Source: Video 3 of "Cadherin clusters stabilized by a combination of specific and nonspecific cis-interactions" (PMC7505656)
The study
The authors tether purified E-cadherin extracellular domains to a fluid supported lipid bilayer, with no cells present, and use single-molecule FRET and tracking, with simulations, to study lateral (cis) interactions. They compare wild-type protein at two surface coverages with a cis-interface mutant (L175D).

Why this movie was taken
It is a raw segment of the intermediate-coverage wild-type condition (about 1,000 E-cad/µm²). A few molecules carry the donor dye Alexa 555, more carry the acceptor Alexa 647, and the rest are unlabelled and invisible. Only the donor is deliberately excited (532 nm, prism-based TIRF). Left panel: donor emission; right panel: acceptor emission from the same area, which reports energy transfer from a nearby donor. Greyscale. Some bright, immobile donor-channel spots may be contaminants or bilayer defects. Acquisition time was 50 ms per frame; the segment's duration is not stated and no clock is printed. Scale bar 10 µm.

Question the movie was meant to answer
How do individual labelled molecules move on the bilayer at this coverage, and does signal appear in the acceptor channel, where and for how long?

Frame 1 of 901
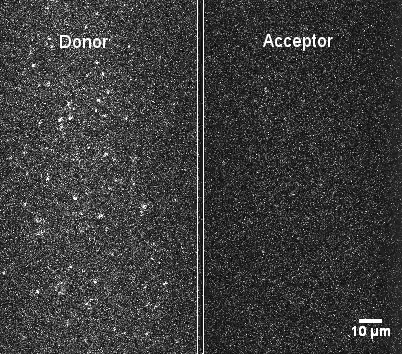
E-cadherin extracellular domains stand here on a fluid lipid bilayer, free to diffuse in two dimensions but without the cytoplasmic tail, catenins or actin that would anchor them in a cell. In epithelia, cadherins on facing cells bind in trans through their tip domains, while neighbours on the same membrane can associate in cis, through an interface between the first domain of one molecule and the second domain of the next. With only one membrane present, the experiment isolates lateral contacts, which are too weak to detect readily in solution but may be favoured when molecules are confined and aligned on a membrane.

At about 1,000 molecules/µm², the average spacing is roughly 30 nm, well beyond FRET range (under about 10 nm), so sustained transfer would require molecules to come together. The donor-labelled minority appears as scattered spots of uneven brightness among many unseen neighbours. The acceptor channel shows almost nothing distinct from noise, with at most a faint candidate or two, so there is no clear energy transfer at this instant. That does not exclude cis association, because pairs lacking a donor or an acceptor are silent. One frame cannot separate mobile cadherins from stuck contaminants; motion must do that.

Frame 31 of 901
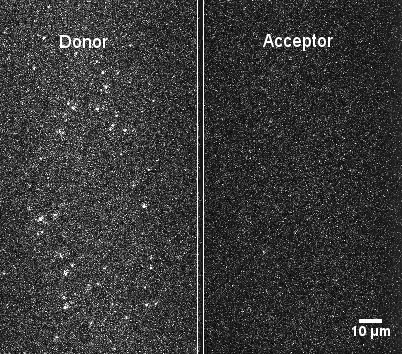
E-cadherin domains already show two kinds of motion. Many are mobile, as expected if lipid tethers carry them by thermal diffusion with no cytoskeletal anchor: over about 1.5 s (if each frame is one 50 ms exposure), much of the donor pattern is reshuffled. Fast molecules readily drop out of detection, probably through motion blur, blinking and bleaching.

A sizeable minority is slow. About twenty donor sites stay occupied throughout; one in mid-field holds to within about 0.1 µm. Two bright donors in the lower half keep their sites for about 1.2 s and are then lost, by bleaching or release. Trapped cadherins, contaminants, bilayer defects or cis assemblies with unlabelled partners could all do this, so immobility alone does not show cis clustering.

The faint acceptor candidate is a fixed spot that stays above noise throughout. A second, weaker acceptor site, higher in the field, coincides with a slow donor, and its acceptor signal about equals the donor's, far above the roughly 9% leakage typical here. A donor and an acceptor held in one slow complex could explain it, but so could a broad-emission contaminant. No roaming molecule shows sustained transfer.

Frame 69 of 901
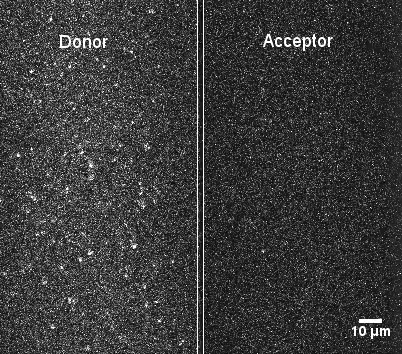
The mobile E-cadherin population keeps exchanging with no visible build-up of clusters: over about 1.9 s (at 50 ms per frame), many donor spots reshuffle while remaining similarly sparse. Lipids in the paper's tracer control movie diffuse at about 1.2 µm²/s, enough to move a few micrometres here, so diffusion alone probably cannot explain so many spots vanishing and appearing mid-field. Blinking, bleaching and fast or dim donors crossing the detection threshold probably contribute.

About fourteen donor sites are held throughout, including the steady mid-field one, which shows no net drift. Such steadiness suits a trapped protein, contaminant or defect better than a slowly diffusing assembly.

The upper acceptor site and its donor go dark together near frame 60, after almost 3 s. Joint loss is expected if the only donor feeding an acceptor bleaches, or if the complex leaves; one contaminant emitting in both channels would look the same. The lower acceptor spot stays lit at its fixed site, so it is not random noise. No roaming molecule shows clear, lasting transfer, but cis pairs lacking either dye would remain invisible.

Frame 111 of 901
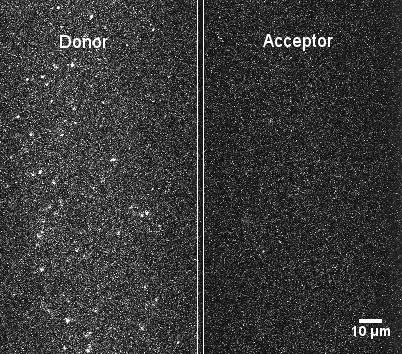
Some E-cadherin domains begin new pauses while others leave theirs, so the population is not simply divided into mobile and permanently stuck molecules. Over about 2.1 s (at 50 ms per frame), most donors reshuffle again, but a bright one appears in the lower part of the field and holds its site for the last 1.3 s. Another settles near the bottom at about 0.7 s and is still there. A third, nearer mid-field, stays for about 0.6 s and is then gone, and the long-held mid-field donor goes dark abruptly after more than 4 s, as one dye bleaching or one molecule leaving would.

Such pauses are what a molecule joining a larger, slower cis assembly might show, since each extra tether adds drag. However, a bilayer defect catching a passing cadherin would look the same, and a blinking stuck spot could mimic arrival.

At one lower-field site, donor and acceptor signals appear together about 1.2 s in and stay to the end, the acceptor at more than half the donor signal and so well above leakage. A donor-acceptor complex arriving or forming in a slow state would show this, though a broad-emission contaminant settling there would too. The older acceptor spot stays lit; the brighter paused donors have no clear acceptor counterpart.

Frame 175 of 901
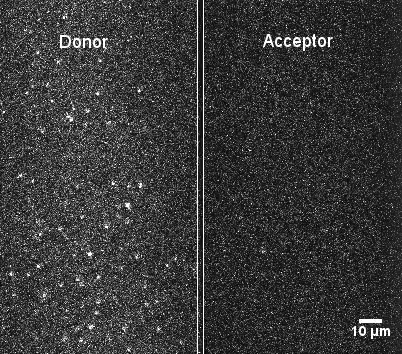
Pauses by E-cadherin domains continue to come and go rather than build into a growing set of immobile clusters. Over about 3.2 s (at 50 ms per frame), the bright donor that had settled in the lower part of the field is lost from its site within roughly half a second. Others take up new stations: one near mid-field stays within about 2 µm for over 2.5 s, drifting at roughly 0.2 µm²/s, and another, further down, holds for at least 1.6 s. A brighter neighbour stays for about a second or less, then a similar spot appears some 3 µm away, probably the same molecule resuming diffusion.

Reversible cis association with unlabelled neighbours could produce this slowing, but so could transient trapping in the bilayer. About fourteen donor sites stay occupied throughout; the strictly immobile ones look more like defects or stuck material.

The lower-field site with matched donor and acceptor signal persists, the acceptor at about half the donor. It is the best candidate here for transfer within a slow complex, although the two signals rise and fall together rather than oppositely, which a two-colour contaminant would also show. The older acceptor spot stays lit at its site.

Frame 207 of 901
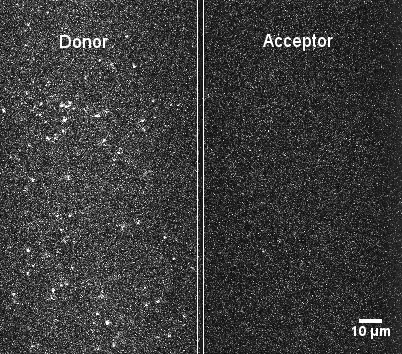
E-cadherin domains continue to enter and leave slow states, with no growing cluster. Over about 1.6 s (at 50 ms per frame), the bright donor near mid-field holds its site for about half a second, dims and is lost. Another, lower down, stays put for about a quarter-second; a similar spot then appears roughly 3 µm away, probably the same molecule diffusing again. Near the bottom, a donor arrives and remains within a fraction of a micrometre for over a second. Reversible cis binding to unlabelled partners or trapping at defects would both fit.

More than twenty sites are occupied throughout. A lower pair about 2.2 µm apart stays at unchanged sites; this is hundreds of times too far for direct cis contact and suggests separate traps or assemblies. The looser donor grouping in the upper field is also micrometres apart, so it is not evidence of molecular clustering.

The matched donor-acceptor site in the lower field is still lit in both channels, so at least one slow donor does carry acceptor signal well above leakage; energy transfer or a two-colour contaminant could supply it. The fixed acceptor spot remains, and the other bright paused donors show no convincing transfer.

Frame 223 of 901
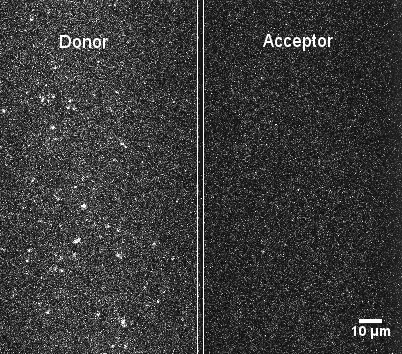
E-cadherin domains keep switching between roaming and pausing, and several bright pause sites turn over within 0.8 s (at 50 ms per frame), although more than twenty others stay occupied throughout. The bright donor near the bottom is gone within about 0.2 s. Another appears some 7 µm away by 0.25 s and holds for about half a second. Ordinary tethered diffusion would cover only 1–2 µm in that time, so it is probably a different molecule. Near mid-field, one donor takes up a site and stays within a fraction of a micrometre for at least 0.4 s; a second holds for at least 0.15 s, then disappears. Free diffusion would probably have carried the longer-lasting one further, so something is slowing it: reversible cis contacts with unlabelled neighbours or a bilayer trap.

The lower-field site keeps its matched donor and acceptor signals, which could report cis contact within a slow complex but could also come from one two-colour contaminant. The fixed acceptor spot persists. The brightest paused donors have no acceptor counterpart, so direct evidence of cis pairing remains ambiguous.

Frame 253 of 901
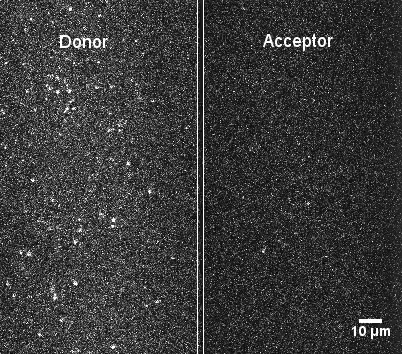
Several E-cadherin domains now sit in deep slow states while others keep passing through. Over about 1.5 s (at 50 ms per frame), the two bright donors near mid-field are lost within about 0.25 s. Two others then hold their sites for about 1 s, and another for about half a second. A donor near the bottom, on site since about frame 83, is lost after 7.6 s during which it crept some 1.8 µm; that gives roughly 0.07 µm²/s, below a tenth of the lipid rate in the control movie. Such creeping fits a large, still mobile assembly better than a fixed trap. In free-draining models, cross-linked molecules contribute drag independently (PMC6023006), so pairing should only about halve mobility and a simple cis dimer is unlikely.

The donor at the lower matched site roughly doubles in brightness and its acceptor signal rises with it, as if a second donor joined the same spot or passed very close. Joint increase is compatible with transfer to a shared acceptor but not proof of it.

The fixed acceptor spot stays lit. A second acceptor signal appears late without a clear donor match; near-complete transfer or weak direct excitation of a slow acceptor could explain it.

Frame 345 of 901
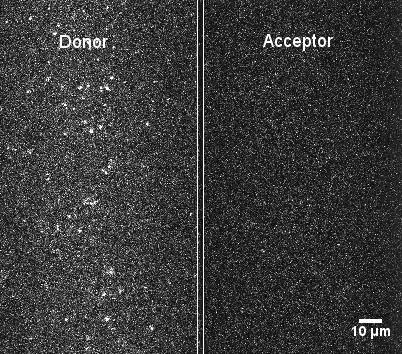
E-cadherin domains keep pausing and leaving over this longer interval, about 4.6 s at 50 ms per frame, with no net growth of clusters. The bright donor near mid-field holds its site for at least another 0.75 s, then is lost by 1.5 s. Most other donors reshuffle, and a very bright one lower down appears and is gone within about 1.5 s. If slowing reflects cis contacts with unlabelled neighbours, assembly and loss appear to balance, although dye bleaching would also end a pause.

Deeper states last longer: a donor near the bottom edge stays for nearly 4 s more before disappearing, and one in the lower mid-field holds within about 0.1 µm at constant brightness throughout. Immobility that strict favours a defect or stuck protein over a small cis assembly. A new mid-field arc of donor signal spans several micrometres, too wide to be molecular contact.

The matched lower-field site loses donor and acceptor together, within about 0.1 s, at 1.3–1.4 s, after about 9 s in all. Bleaching of a donor that fed the acceptor, or departure of the whole complex, would do this, as would a two-colour contaminant leaving. By the end, another site, in the upper field, shows both signals. The fixed acceptor spot never disappears, and an acceptor-only signal holds a mid-field site for about 1 s.

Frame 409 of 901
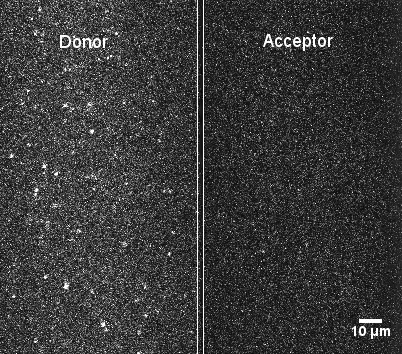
Some E-cadherin domains keep entering pauses of about half a second to a second while others hold much longer, and after another 3.2 s (at 50 ms per frame) there is still no growing cluster. In the lower field, one donor holds its site for about 0.5 s and is gone; a brighter one then appears nearby and keeps its position for at least 1 s. Above mid-field, a bright donor keeps its site throughout with little or no net motion, as a trap would give. The mid-field arc vanishes within about 0.55 s, so it was probably a chance grouping or the blurred path of a moving molecule.

Acceptor signal appears at more than the fixed spot. A donor settles in the upper field early on, and acceptor signal at about a third of the donor's follows about half a second later and stays; this order suits an acceptor-labelled neighbour joining a donor already slowed. Near mid-field, an acceptor-only signal holds for about 2 s, then another about 2 µm away for 0.8 s, perhaps one slow complex moving. With no donor visible, near-complete transfer and weak direct excitation of the acceptor both fit.

The fixed acceptor spot stays lit throughout, brightening only slightly part-way.

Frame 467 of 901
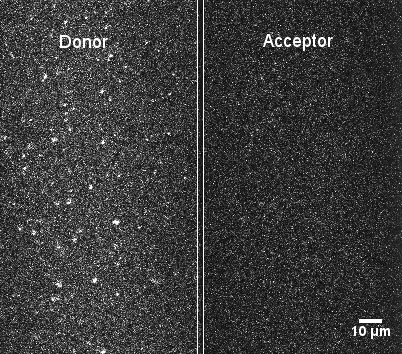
Several E-cadherin domains stay slow for seconds while molecules around them keep exchanging over 2.9 s (at 50 ms per frame). The bright lower donor is lost within about 0.5 s. By then, two donors have taken up sites near mid-field, and both remain through the last frame, about 2.4 s; a third, weaker spot recurs at one place throughout, as it has since about frame 239. Two more appear nearby and hold for the final second. These sites are micrometres apart, so they are separate slow states rather than one growing cluster.

The strictly fixed ones hold to within about 0.1 µm, far below any free tethered motion, so a trap fits better than a cis assembly that should still creep. Another donor holds for about a second, shifts some 1.6 µm, holds again and is lost; escape and recapture, or replacement by another molecule, could explain this.

At the upper matched site the acceptor signal roughly doubles while the donor stays steady. Transfer that simply became more efficient should dim the donor, so a further acceptor or another emitter joining the spot is more likely. The fixed acceptor spot stays lit and does not fade.

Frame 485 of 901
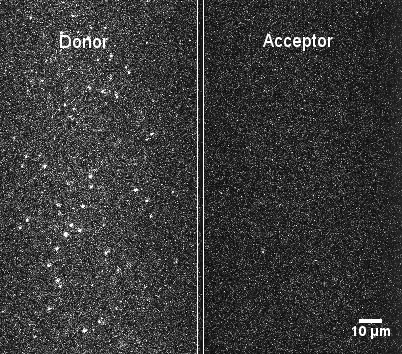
Several E-cadherin domains stay slow across this 0.9 s (at 50 ms per frame), while others pass through and no cluster grows. One of the long-lived mid-field donors remains at its site throughout, extending its stay beyond 3 s and favouring a trap over a small cis assembly; its former companion is lost at about 0.15 s in a single step, as one dye bleaching or one molecule leaving would. Below it, two donors pause several micrometres apart for about 0.3–0.5 s, then only a spot some 3 µm from one site remains, consistent with release, dye loss or replacement. The loose donor group nearby spans micrometres, so its members are not in direct cis contact.

The fixed acceptor spot is lit throughout. A bright donor, settled nearby for about a second already, holds roughly 1.5 µm from the matching position. True transfer needs nanometre contact, so this neighbour is not its partner. The bright donor creeps at about 0.07 µm²/s, slow but not pinned, as a larger assembly might.

The upper matched site keeps donor and acceptor signals together. No roaming donor shows clear transfer.

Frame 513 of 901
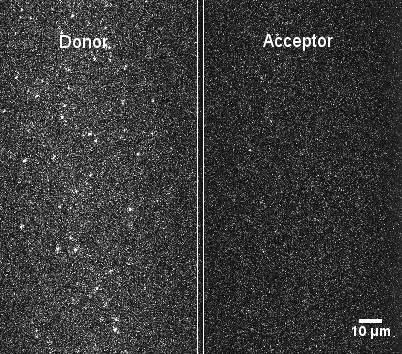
Several of the E-cadherin domains held in slow states around mid-field now leave them or go dark, slightly more than arrive, so the occupied sites thin out a little rather than grow into clusters. At 50 ms per frame, the interval is 1.4 s. At least four donors, micrometres apart, hold their sites for 0.7 to 1 s and are gone by the end, and the spot held below them since about frame 239 is lost abruptly. Release is one reading, but dye bleaching would look similar, and their separation argues against one cluster breaking up.

The long-lived mid-field donor stays, but its brightness falls in one step to about 60% at 0.8–1 s. Two dyes at one site, one of them bleached, would do this; that could mean a trap holding two molecules or a stuck multi-dye object.

New pauses still begin. A lower donor settles within about 0.8 s and stays to the end, longer than free diffusion would probably allow.

The fixed acceptor spot stays lit, and the slow donor about 1.5 µm from its matching position remains too far off for transfer. The upper matched site keeps both signals. No roaming donor shows transfer.

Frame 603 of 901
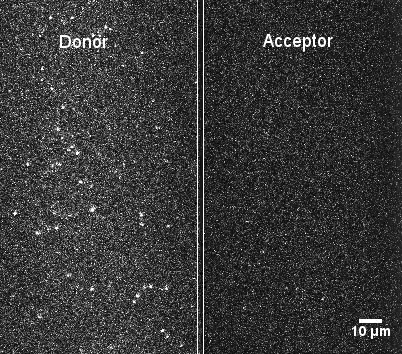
Individual E-cadherin domains again alternate between slow and mobile states, and about as many stays begin as end over this 4.5 s (at 50 ms per frame). One bright mid-field donor site is occupied for about 0.75 s; a similar spot then lies about 3 µm away for another 0.75 s before it is lost. Free diffusion could span that gap, so this may be one molecule released and recaptured, through cis contacts in a large assembly or at a trap, though replacement is possible. A fixed upper-field donor persists throughout, and the long-lived mid-field donor holds on at its reduced brightness, as trapped material would. The curved chain of lower-field donors in the last frame has micrometre gaps, so it is not a cis cluster.

The upper matched site loses donor and acceptor together about 0.3–0.4 s in, after some 8 s. A donor bleaching would silence both if it had been feeding the acceptor; departure of the complex, or of a two-colour contaminant, would look alike.

The slow donor near the fixed acceptor spot also disappears, while the acceptor spot itself carries on unchanged, so that donor was not feeding it. No roaming donor shows clear transfer.

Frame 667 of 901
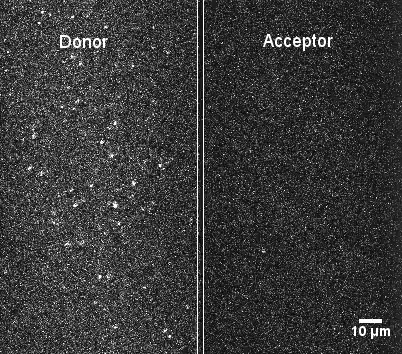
E-cadherin domains keep switching between slow and mobile states over this 3.2 s (at 50 ms per frame), and no cluster grows. Near the left of mid-field, a donor can tentatively be followed almost throughout: it shifts about 1–2.5 µm per half-second yet ends only some 2 µm from where it began. Those steps suit ordinary tethered diffusion, so staying in a neighbourhood need not mean trapping. Elsewhere, one donor keeps its site to within a fraction of a micrometre for the last half-second. Upper-field spots and the dimmed mid-field donor stay fixed, as traps or stuck material would.

A bright pair low in the field gives way to similar bright spots 14–21 µm away at half-second intervals. Tethered diffusion is too slow for that, so these are probably different molecules. The pair's members lie micrometres apart, not in direct cis contact.

The fixed acceptor spot stays lit throughout. Such steadiness, without blinking or bleaching, is unlike a single acceptor dye and favours a fixed emitter. Late in the interval a weak site in the lower mid-field shows matched donor and acceptor signal, a possible slow complex undergoing transfer but equally a two-colour emitter.

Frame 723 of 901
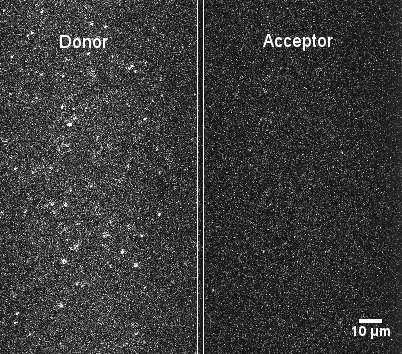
E-cadherin domains continue to enter and leave slow states without a growing cluster over this 2.8 s (at 50 ms per frame). In the lower field, one donor takes up a site by about 1.9–2.2 s and is still there at the end. Midway through its stay, a second donor lies some 3 µm away, then is gone from that position. They may have passed near each other by chance, but they are far too distant for direct cis contact.

Other donors keep their sites for roughly half a second to a second, and about fourteen sites stay occupied throughout. The slowest could be held in large assemblies with unlabelled neighbours or by bilayer traps, though their release cannot be separated from dye loss. Fixed upper-field spots persist, as traps or stuck material would.

The fixed acceptor spot stays lit at its old site, which again favours a stable emitter over reversible cis contact. The weak lower mid-field site keeps matched donor and acceptor signals, the acceptor about as strong as the donor and so well above leakage; a slow complex with transfer, or one two-colour object, could give this. No roaming donor shows clear transfer.

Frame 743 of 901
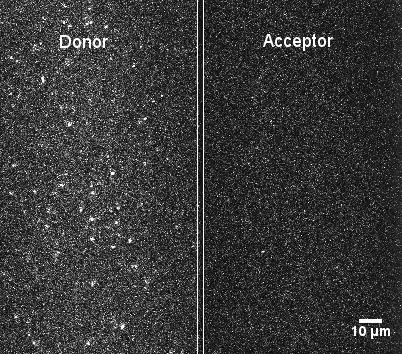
E-cadherin domains keep entering and leaving slow states, without cluster growth, over this 1 s (at 50 ms per frame). The clearest arrival is a bright mid-field donor that takes up a site at about 0.6–0.7 s, reaches full brightness within about 0.1–0.2 s and holds to the end. No slow donor was leaving a site close by, so a fast molecule was probably caught there, or a dye already there lit up.

Of three bright donors that began the interval paused in the lower field, one is lost within 0.35 s, a second by about 0.9 s after creeping roughly 1 µm, and the third holds its site to the end, though dimmer. The creeping one is consistent with a slowly diffusing cis assembly, though localisation noise or a loose trap could also explain it. Several donors gather around mid-field by the end, but micrometres apart.

Fixed upper-field donors persist, and about 25 sites stay occupied throughout. The acceptor spot stays lit at its old site; its slight brightening in the last frame is within noise. A dim donor signal lies within about 1 µm of the matching position; it neither rises nor falls with the acceptor, so transfer is not established. No roaming donor shows it.

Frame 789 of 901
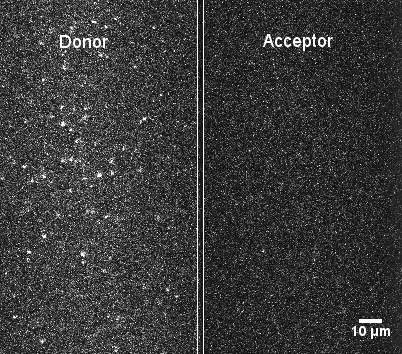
E-cadherin domains keep splitting between roaming and slow states over this 2.3 s (at 50 ms per frame), again without cluster growth. The bright mid-field donor that had just settled keeps its site to within about 0.3 µm throughout, at near-constant brightness apart from noise. A freely diffusing tethered molecule would probably cover several micrometres in that time, so a trap is more likely than a small cis assembly. The donor still paused low in the field remains for at least 0.75 s more, then is lost by 1.15 s through release or dye loss.

Shorter pauses accompany these. Two upper-field donors about 2 µm apart are seen at nearly the same sites 0.4 s apart, then disperse or go dark, and a lower one holds for at least 0.35 s before it is lost. Their spacing rules out direct contact between them, but unlabelled neighbours could be slowing each.

The fixed acceptor spot stays lit throughout. The weak matched donor-acceptor site in the lower mid-field is dark in both channels, consistent with loss of a complex or of its donor, or with a two-colour emitter leaving. No roaming donor shows clear transfer.

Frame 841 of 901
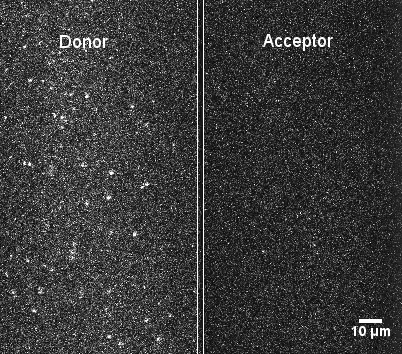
E-cadherin domains keep occupying slow states and leaving them over this 2.6 s (at 50 ms per frame), with no growing cluster. The bright mid-field donor stays at the site it reached near frame 737, within a fraction of a micrometre and at steady brightness, so one dye in one trap explains it better than successive visitors. That is far slower than free tethered diffusion, and a small cis assembly is unlikely. A brighter donor about 6 µm away is lost by 0.45 s.

Shorter stays accompany it. A second donor holds about 5 µm from the persistent one for some 0.45 s, and a lower one stays for the last 0.85 s. Two donors about 2 µm apart keep nearly the same sites for the final 0.45 s, too far apart for direct cis contact.

In the lower mid-field, donor and acceptor signals rise together at one site within the first 0.3 s and stay lit, the acceptor stronger than the donor and many times above leakage. This is what a slow complex with efficient transfer would show, though a two-colour contaminant binding there would look alike. The fixed acceptor spot stays lit. No roaming donor shows clear transfer.

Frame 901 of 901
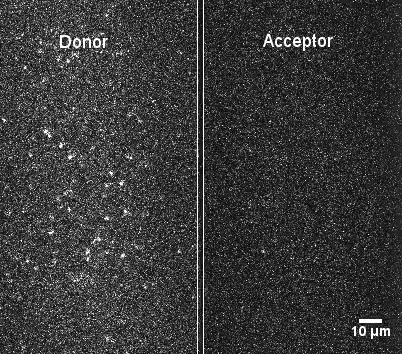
E-cadherin domains end the segment still exchanging between roaming and slow states, with no growing cluster over this last 3 s (at 50 ms per frame). The persistent mid-field donor goes dark about 1 s in for less than 0.2 s, then resumes at the same site and brightness and is there at the end, some 8 s after arriving. Blinking of one dye at a trap explains this better than replacement or a small cis assembly.

Other stays are shorter. A lower donor stays within about 1.5 µm for 1 s; a spot some 5 µm away then holds for 0.5 s and is lost, more likely a different molecule than the same one released. Another donor keeps its site for the final half-second. The many donors around mid-field at the end lie micrometres apart, so none shows direct contact.

The lower mid-field site keeps matched donor and acceptor signal to the end, for over 5 s in all, the acceptor usually stronger. Transfer within a slow or trapped complex fits, but a two-colour emitter remains possible because the two signals never change oppositely. The fixed acceptor spot is still lit; after about 45 s without bleaching it is unlikely to be one acceptor dye. No roaming donor shows clear transfer, but cis contacts that are brief or lack either dye remain possible.

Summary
E-cadherin extracellular domains, tethered to lipids and free of catenins and actin, diffuse in a crowded two-dimensional layer where neighbours may meet through weak cis contacts. Only a tiny labelled minority is visible: about 45–50 detected donors at a time in a field that should hold over ten million molecules at the stated coverage. The 901 frames span about 45 s at 50 ms each.

From the first frames, donors divide into fast ones that drop out of sight within a tenth of a second or so and slow ones that keep a site or creep. About 25–40 sites at most moments hold a donor for a second or more. Many stays last several seconds: one donor stays from about frame 83 to 235, another from 239 to 497, and another from 737 to the end. Most bright stays begin and end abruptly, as single dyes arriving, leaving or bleaching would. A few spots stay fixed throughout. Slow states turn over without visible cluster growth.

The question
Labelled molecules show mixed behaviour. Lipids in the tracer control diffuse at about 1.2 µm²/s. Some slow donors here creep at roughly 0.03–0.2 µm²/s (frames 83–235 and 115–181), while others do not move beyond about 0.1 µm for seconds (frames 239–497), as traps would give. Cis assemblies with unlabelled neighbours are better candidates for the creeping ones.

Acceptor signal does appear. The brightest spot is fixed, low in the field and lit from start to end, with a weak, uncorrelated donor-channel signal close to the same place; a stable emitter is likelier than transfer. Elsewhere, acceptor signal comes and goes with a slow donor at the same site, at 50–140% of the donor signal when average leakage is about 9%: frames 1–59, 95–280, 327–490, 370–518 and 790–901. These last about 3–9 s and fit donor and acceptor held in one slow complex. Two-colour contaminants are not excluded, because the signals change together and never oppositely. Acceptor-only signals near mid-field (frames 247–271 and 319–403) could be near-complete transfer or direct excitation. No transfer was followed on a roaming donor.

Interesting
First, slowness depends on coverage in the companion movies. Judged over about 0.8 s, staying donors are about 10% of those that could be classed as staying or passing at low coverage, 43% here, 56% at high coverage and 40% for the high-coverage L175D mutant. Crowding and cis contact could both contribute; confidence is moderate, since each is one movie with its own brightness and defects. Replicates at matched density and brightness would test it.

Second, one mid-field donor site falls in a single step to about 60% brightness near frame 502 and remains until about frame 810. Two dyes at one trap or stuck object could explain this; confidence is low to moderate. Step-counting at many sites, with and without the cis interface, would show whether slow sites hold several cadherins.

Third, the number of visible donors stays level from start to end despite frequent losses, so mobile molecules from outside the illuminated area may replace bleached ones, or blinking may dominate. Confidence is moderate. Varying laser power and illuminated area would separate these.

